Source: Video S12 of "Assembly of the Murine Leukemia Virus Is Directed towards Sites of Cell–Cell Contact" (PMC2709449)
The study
The authors use spinning disc confocal imaging of living cells to follow single particles of a model retrovirus, murine leukemia virus (MLV), as they assemble, are released and pass between cultured cells, with and without contact between virus-producing and target cells.

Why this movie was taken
It is a long-term recording of one COS-1 cell producing MLV, cocultured with a rat XC target cell that expresses the MLV receptor. Red is Gag-YFP, the viral structural protein, made only in the producer cell; bright red spots are scored as viral particles. Green is CFP on two proteins: dynamin2-CFP in the producer cell, used as a marker of cell-cell contacts, and the receptor mCAT1-CFP in the target cell. Both cells can therefore appear green. Three panels show the same field: merge (left), green (middle), red (right). A z-stack was taken every 134 s for about 8.5 h; the clock is printed in each panel (h:min:s). No scale bar is shown.

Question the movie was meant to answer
Over several hours, where and when do viral particles appear and move, and how does this relate to the green signal and to contact between the two cells?

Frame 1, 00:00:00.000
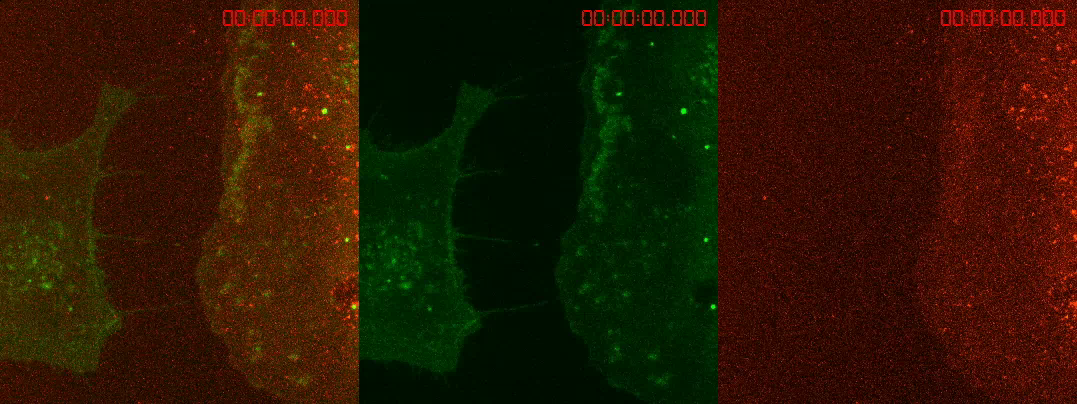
The COS-1 producer cell is making MLV Gag but has not yet made broad contact with the XC target cell. Gag-YFP identifies the producer: a diffuse haze fills it and stops at its margin, consistent with Gag that is not yet assembled. The neighbour shows mCAT1-CFP on its surface and in internal spots, probably endosomes or secretory vesicles, with no comparable Gag haze. It does already carry one Gag-labelled punctum in its cell body, perhaps a particle taken up before filming, so Gag spots in the target are not all new arrivals.

From other work, Gag is made in the cytosol, binds the inner plasma membrane through its myristoylated end, and multimerizes by the thousands into a bud that ESCRT proteins cut free. Viral Env on the particle or producer surface can bind mCAT1, which can hold the cells together and lead to viral entry. The experiment asks whether contact changes where Gag assembles.

A cell-free gap separates the cell bodies. The target sends several thin processes, filopodia or retraction fibres, across much of it, and any contact at their tips is not resolved. Dynamin2-CFP is enriched in a ruffled band behind the producer's facing edge, so this enrichment does not by itself mean contact. Gag puncta cluster deep in the producer, where they could be surface particles or Gag on internal membranes. The facing edge has few, giving a baseline for later assembly there.

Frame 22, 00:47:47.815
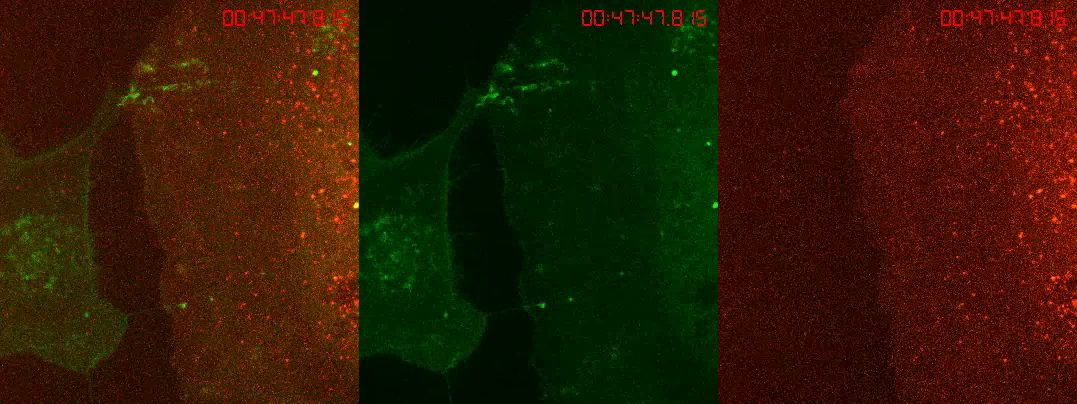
The producer and target have now made their first contacts, through thin extensions rather than a broad junction. As the producer spreads toward the target and narrows the gap, its edge meets the target's lower process by about 11 min, and a filament from the upper corner lies over the producer by about 18 min. That corner then draws out into an arm that reaches the producer's edge. From there, CFP-rich streaks lengthen and brighten over the producer's margin. The lower process ends in a clear CFP spot on the producer by about 32 min.

The streaks are probably target filopodia lying against the producer. They outshine the same processes in the gap, which suggests mCAT1 clustering by Env, dynamin2 recruitment, or both; CFP on both proteins cannot separate these. The dynamin2-rich ruffles along the producer's edge fade by about 41 min, perhaps because protrusion is slowing, though contact is still local.

Gag puncta stay concentrated deep in the producer, at little-changed density, and do not concentrate at the contacts. Contact-associated CFP therefore appears before any clear local Gag enrichment. The Gag punctum already in the target only wanders locally, so it is no evidence of new transfer.

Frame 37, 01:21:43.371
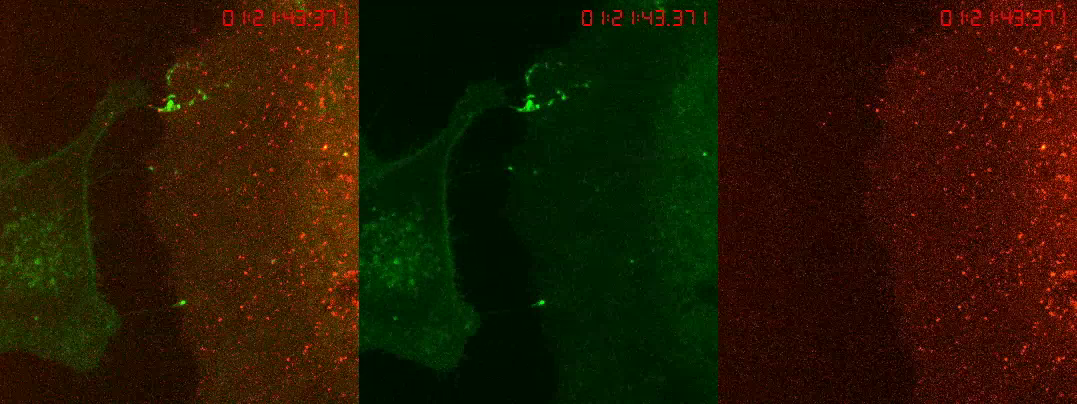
The first Gag particles now reach the target's arm while the producer's facing edge pulls back. Puncta gather at the upper contact by about 66-68 min, and one faint punctum can be followed, with some ambiguity among neighbours, from the outer arm toward its base between 68 and 79 min, opposite to the producer's retreat. Others follow onto the bridge and outer arm by 82 min. This is probable transfer; whether these particles were assembled at the contact is not seen.

The contacts hold as the gap widens from about 66 min, so the bridges apparently act as tethers. The upper arm lengthens and broadens at its tip as the producer's margin pulls back, and by about 82 min only a thin, CFP-bright bridge spans the gap there. The long CFP streaks shorten and break into bright puncta that travel with the margin, suggesting the filopodia are anchored to it. Env-mCAT1 binding is a probable glue, but ordinary adhesion could also do this. The lower contact persists, and a weaker one appears between them at about 54-59 min.

Gag puncta also become denser toward the facing edge, though most still lie deep in the producer.

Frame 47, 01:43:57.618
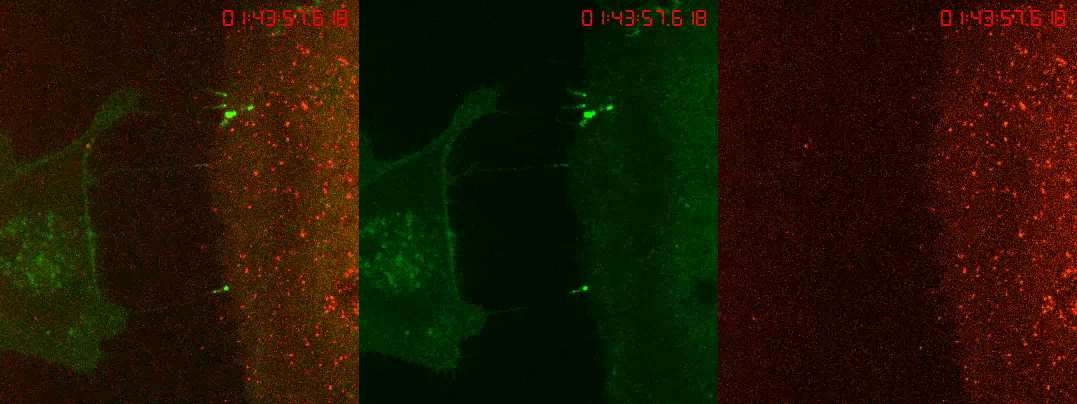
Several Gag-labelled particles now travel along the target's arm toward its body, so transfer is no longer a single event. Puncta on the upper bridge and outer arm at about 84-88 min pass down the arm. A close pair at 93 min is followed as one bright punctum from 95 min, which nears the arm's base by 104 min. Another punctum is already at the cell-body edge by 95 min. The producer's margin retreats steadily the other way, so producer movement cannot account for this. In other work, retroviruses surf along target filopodia on retrograde actin flow after Env-receptor binding (PMC3185721). That is a likely mechanism here, but transport inside an endosome would look similar, and which buds released the particles was not seen.

The contacts still hold as the gap widens, and their filaments stretch. At the upper site, the CFP streaks draw into a compact patch with short prongs facing the target, suggesting filopodial tips still anchored under tension. Gag puncta remain scattered across the producer, only slightly denser beside the upper contact, so these sparse contacts have not clearly redirected assembly.

The retreat also uncovers Gag puncta that stay fixed outside the cell from about 88 min, apparently particles left on the substrate.

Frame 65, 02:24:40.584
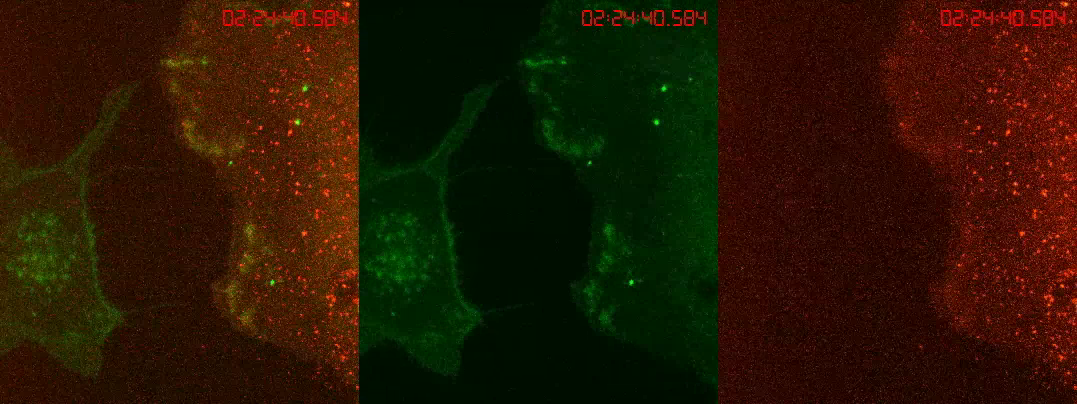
The producer reverses from retreat to protrusion as its old tethers let go. Its upper margin bulges toward the target's arm from about 117 min, and a second lobe follows lower down from about 131 min. A CFP-rich ruffled band lies just behind each leading edge, probably dynamin2 at remodelling actin; in other cells dynamin2 is enriched in the distal lamellipodium (PMC3978067). The bands' return with protrusion supports the earlier link between ruffle loss and slowed spreading, and makes CFP alone a poor sign of contact here.

The upper contact's prongs collapse into isolated puncta by 117 min, which move deeper into the producer as its edge advances. The lower streak later rounds up too. These are probably mCAT1-bearing filopodial tips torn from the target, carried rearward on the producer's surface or internalized; the images cannot tell which.

The bright transferred Gag punctum reaches the junction of arm and cell body at about 106-108 min, then weakens; dimmer puncta lie just inside the cell by 117-122 min. No further particle crosses. Gag puncta uncovered by the earlier retreat stay fixed on the bare substrate. Most other puncta remain behind the new lobes, which contain diffuse Gag, so protrusion has outpaced visible assembly. The target's arm now almost meets the upper lobe, joined by a faint filament.

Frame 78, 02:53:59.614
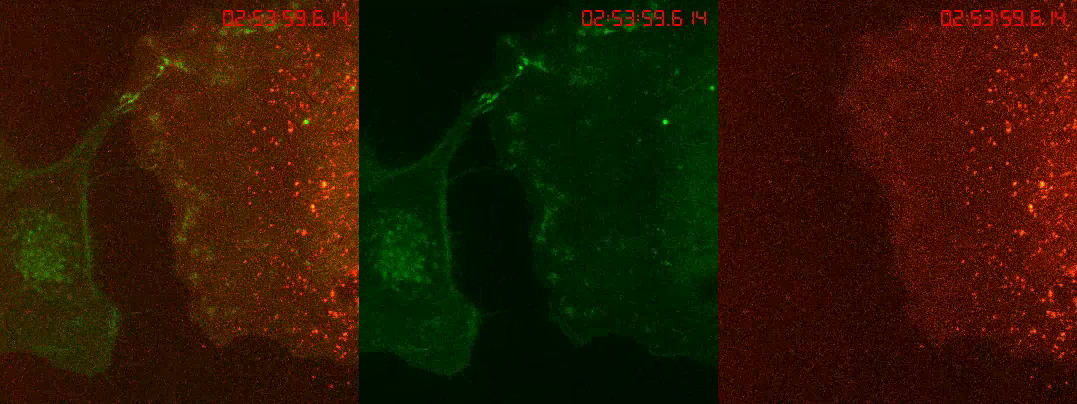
The producer spreads a broad lamella into the gap and re-forms the upper contact, this time against the tip of the target's arm. Its two lobes merge into one front that advances mostly before about 165 min, then slows. The CFP ruffle band runs almost continuously behind this front at 158 min and breaks into weak patches by 170-174 min, again linking the band, probably dynamin2, to active protrusion.

The upper CFP streak instead persists and forks. By 165 min a beaded filament joins it to the arm, and bright short streaks then build where arm and producer edge meet. This fits target filopodia gripping the producer, with mCAT1 clustered by Env, though dynamin2 could contribute. One older CFP punctum moves deeper into the producer; another barely shifts.

The new lamella contains diffuse Gag but almost no puncta. These remain deep, where some are now brighter, suggesting continued assembly or clustering. Renewed contact thus again precedes any visible local Gag assembly, and no new transfer is evident.

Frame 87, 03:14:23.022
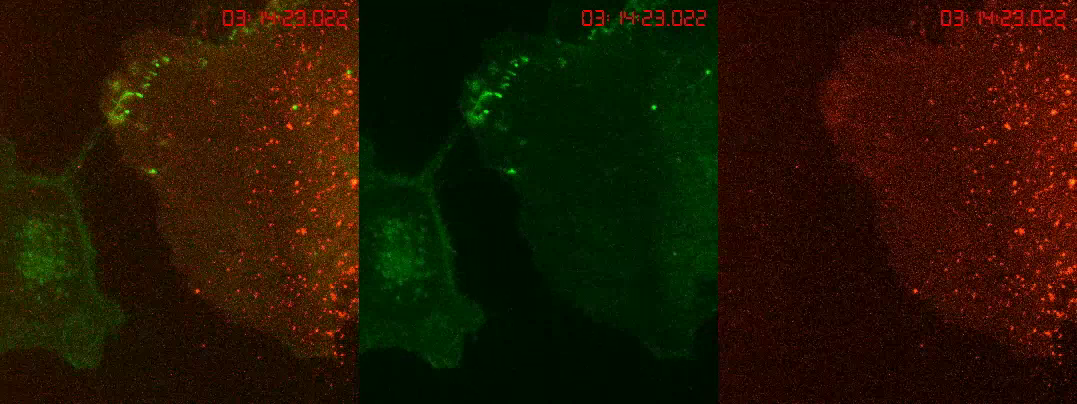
The producer now polarises toward its upper contact, which strengthens as the rest of its front withdraws. Its upper lobe pushes over the tip of the target's arm while its lower margin retreats, and the weak ruffle patches along the front are mostly gone by about 190 min. CFP at the contact instead builds, from about 185 min, into a bright patch and a comb of short parallel streaks. These are probably several target filopodia anchored on the producer, with mCAT1 clustered by Env, though dynamin2 may contribute. Between about 190 and 194 min the arm thins to a tether, leaving the bright patch on the producer's lobe. A smaller streak below it rounds into a punctum.

Gag puncta appear at the contact from about 183-185 min, and diffuse Gag is brighter in the lobe by 194 min. This could be early local enrichment, or simply thicker cytoplasm. One distinct punctum lies where lobe and arm meet at 192 min, and a fainter one sits near the arm's base at 194 min. If these are the same particle, it travelled several times faster than earlier ones, so transfer is probable but not secure. Another punctum stays fixed outside the retreating lower margin, probably left on the substrate.

Above the producer, the dim CFP outline of another cell without Gag haze comes into view by about 192-194 min, lined by CFP puncta where the cells meet.

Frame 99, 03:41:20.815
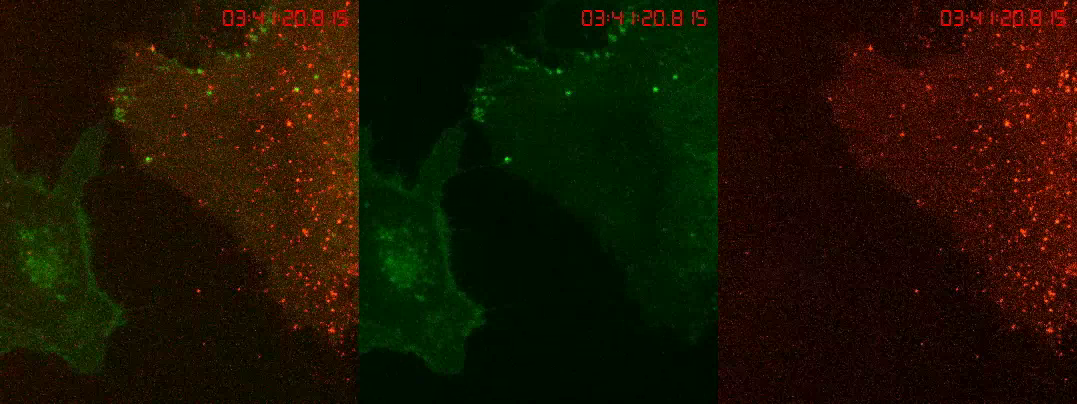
The producer retracts its lower front but stays pinned at the upper contact, so its margin becomes a slope running back from an anchored tip. The withdrawal is gradual and strands a Gag punctum that stays fixed from about 194 min, first at the cell edge and then well outside it. This supports the earlier idea that some particles are released onto the substrate.

A second neighbour now takes part. A CFP-bearing cell without Gag haze, probably another receptor-expressing target, lies against the producer's upper margin. CFP puncta line the shared border, which unlike the slender first contact is broad. Several Gag puncta overlie this neighbour, so virus may be passing to it too, though particles left by the producer could look the same.

At the first contact, the bright CFP patch breaks into small puncta by about 203 min, probably as filopodia detach. One punctum moves steadily deeper into the producer from then on, consistent with rearward surface flow or endocytosis. The target rebuilds its arm from about 212 min, sending a broader protrusion toward the remaining cluster. A thin filament keeps the lower contact tethered, most clearly around 208-217 min.

A few Gag puncta now dot the producer's lobe, including one beside the contact from about 215 min. Most remain deep, and no new crossing to the first target is clear.

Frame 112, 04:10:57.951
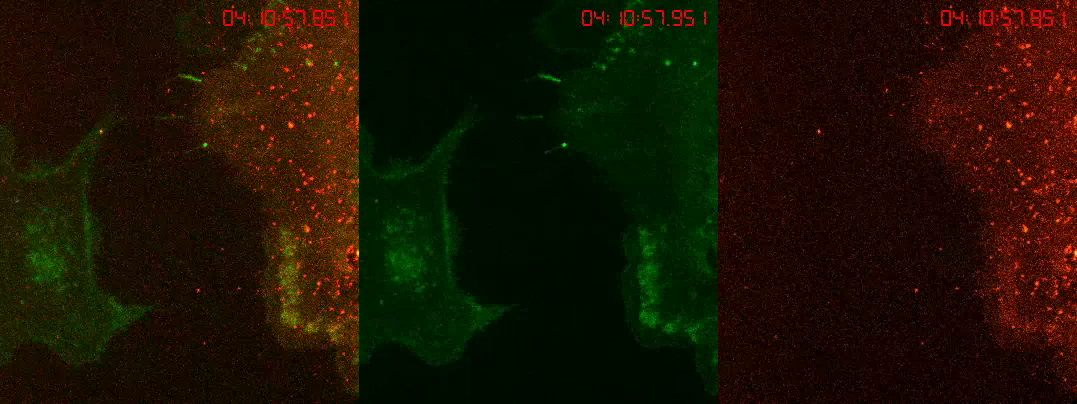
Gag particles now move from the contact down the target's arm, the strongest evidence of transfer so far. Two Gag puncta travel the arm in succession from about 233 min and near its base by 242 min. One is at the cell-body edge by 244 min, and two lie there by 246 min. A third, brighter punctum is at the arm's tip at 246 min and partway down by 251 min. All three paths run opposite to the producer's retreat, consistent with filopodial surfing, though endosomal transport remains possible and the source buds were not resolved. The first two start as puncta beside the contact at about 228-230 min, so the handover began there, but that does not show they assembled there.

As the producer's upper lobe withdraws, the CFP clusters stretch into rods bridging the gap, supporting anchored target filopodia. These are nearly isolated from the thinned arm by 251 min. Several Gag puncta stay fixed outside the retreating lower margin, suggesting release onto the substrate.

From about 242-246 min the lower margin protrudes again with a strong CFP ruffle band, probably dynamin2, and no target contact there. Above, the second CFP-bearing cell stays against the producer's upper margin, with Gag puncta over it and CFP puncta along the border.

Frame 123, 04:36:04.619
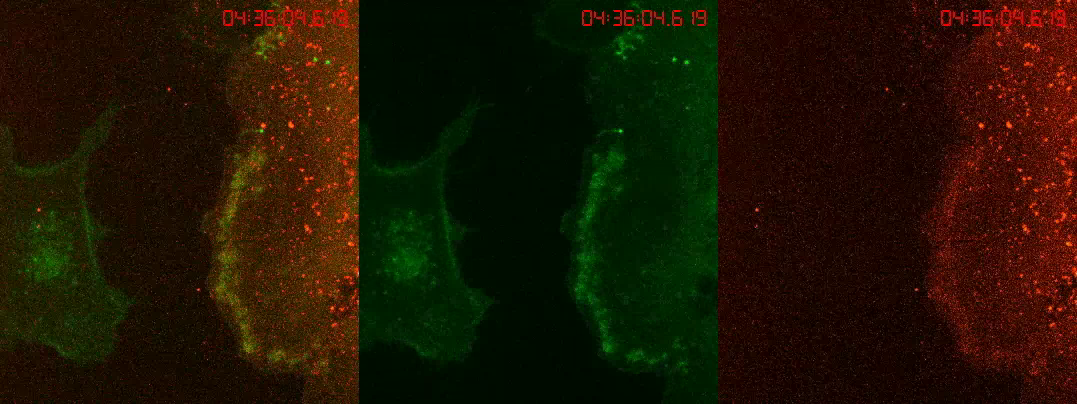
A Gag-labelled particle now completes the journey from the target's arm into its cell body. The bright punctum seen partway down the arm at 251 min nears its base by 255 min, pauses there from about 260 to 267 min, then jumps inward by 271 min and lies near the internal CFP cluster by 276 min, with a second punctum beside it. The change from steady travel to pause and rapid inward movement could mark a switch from surface surfing to endocytosis and microtubule transport, but entry itself is not resolved.

The upper contact meanwhile fails as the producer's lobe withdraws: its CFP rods fade by about 262 min, leaving one punctum with a short tail. Two Gag puncta stay fixed outside the lobe, apparently left on the substrate.

Lower down, the producer spreads a broad lamella behind a lengthening CFP band, probably dynamin2, without touching the target. Few Gag puncta occupy this new area, so protrusion again outpaces visible assembly.

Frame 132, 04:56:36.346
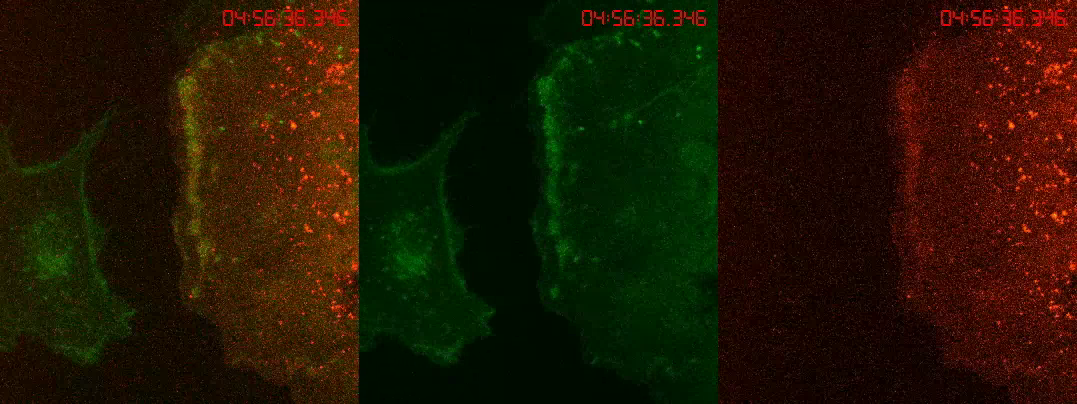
The producer shifts its protrusion from its lower front to its upper flank and spreads across the area it had given up, without touching the first target. New upper lamella appears by about 281 min and fuses with the lower lobe by 285-290 min. The CFP band follows this shift: it breaks up below by 283-285 min, then lines the upper front. This again ties it, probably as dynamin2, to active ruffling rather than contact. At the upper corner the producer still abuts the second CFP-bearing cell. The old contact's CFP tail is gone by about 283 min, and its punctum later moves deeper.

Particles on the substrate are overtaken: one fixed Gag punctum meets the advancing lower edge at about 285 min, a faint one nearer the upper front at about 290 min, while a brighter neighbour of the latter is no longer visible by 283 min.

In the target, the transferred Gag punctum stays by the internal CFP cluster until about 283 min, then creeps a little deeper and dims. Two weak puncta remain there at 290 min and a single faint one at about 294 min. Capsid release after fusion, degradation, bleaching or leaving focus could explain this. A faint punctum on the arm's outer part at about 280-285 min cannot be followed further. New lamella remains nearly free of puncta, and no new transfer is clear.

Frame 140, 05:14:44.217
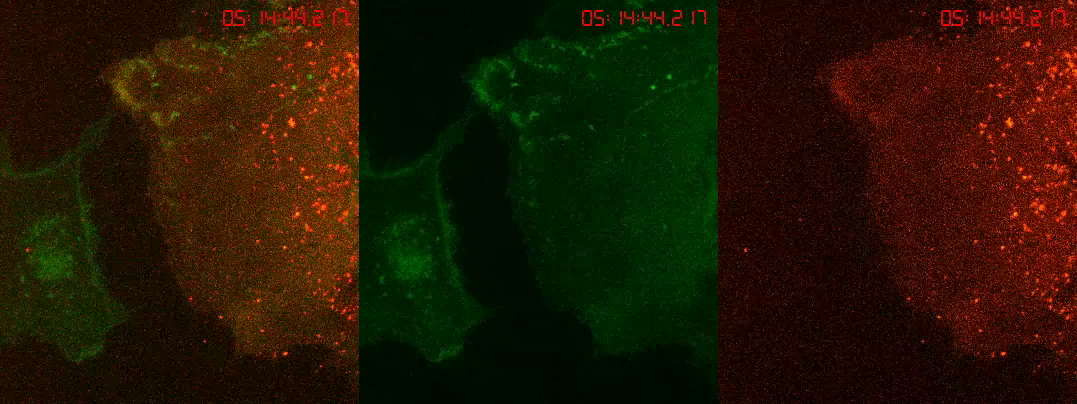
The producer focuses its protrusion into one pointed upper lobe and re-forms contact with the target. The lobe grows steadily from about 299 min, and the target's arm reaches toward it as a faint, thin process that appears to touch it by about 305-308 min, is clearly joined by 312 min and is thicker at 315 min. The CFP band fades along the facing margin, mostly after 308 min, but persists at the lobe, curling into a ring by 315 min. This probably marks a circular ruffle; in other cells, dynamin2 localizes to such structures. Because the band lined this front before contact, its signal need not reflect Env-mCAT1 binding. Diffuse Gag is also brighter along the band, so folded membrane or thicker cytoplasm may explain part of the CFP enrichment I attributed to dynamin2.

No clear Gag puncta gather at the new contact. A Gag punctum appears beside the target's internal CFP cluster by about 310 min and stays there, possibly the dimmed particle back in focus or another particle. Puncta also lie just outside the retreating lower margin, consistent with particles left on the substrate.

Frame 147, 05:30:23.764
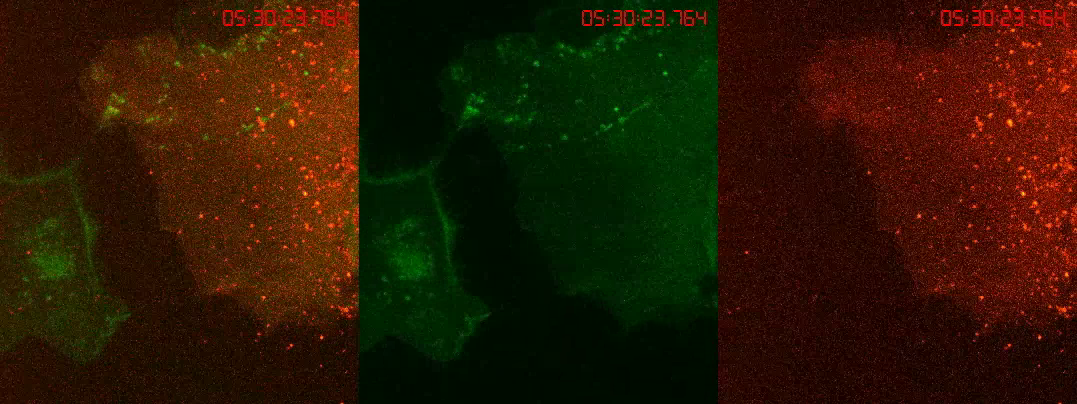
The producer keeps its renewed contact while Gag puncta begin to populate its previously bare lamella. From about 321 min, small discrete puncta appear across the central and lower lamella, some close to the facing edge, and they are more numerous by 330 min. This fits delayed Gag assembly on recently spread membrane, although vesicle delivery or particles moving along the surface could look similar. They are scattered and mostly away from the contact, so assembly is still not visibly directed there.

The upper lobe broadens and rounds over the arm's tip. Its CFP ring breaks up after about 317 min, supporting a transient circular ruffle, while CFP becomes concentrated where the arm attaches by 330 min. That patch better fits a contact, through mCAT1 clustering, dynamin2 or both, but diffuse Gag is also raised there, so thicker cytoplasm may contribute. The arm thins but holds, probably under tension.

The lower margin retreats, leaving more puncta outside it. The target's internal Gag punctum barely moves, and no new transfer is clear.

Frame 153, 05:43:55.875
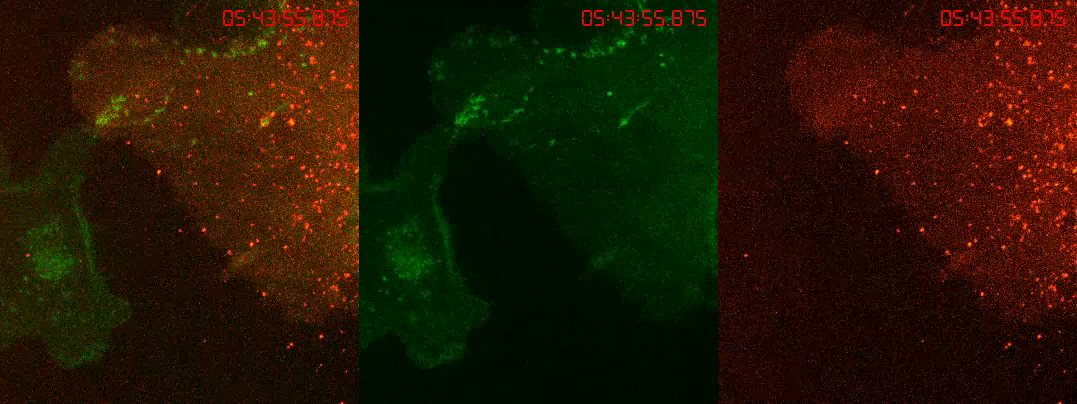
The target now reinforces the contact from its own side while the producer pulls back. Until about 337 min a thin tether joins the cells; from about 339 min the target sends a broad, faint mCAT1-CFP-bearing protrusion along it, reaching the contact by 344 min. CFP streaks there build into a bright comb at 342-344 min, probably target filopodia gripping the producer, though dynamin2 may contribute. Env-mCAT1 binding may stabilise this protrusion, but ordinary adhesion could too.

The producer's free margin retracts into a slope hanging from the contact. Two Gag puncta barely move as the margin passes them and end up at or outside it, further evidence of particles left on the substrate or on unresolved retraction fibres.

Diffuse Gag remains raised beside the contact, but discrete puncta do not accumulate there, so a stronger contact has not yet visibly redirected assembly. The target's internal Gag punctum stays put, and no new transfer is clear.

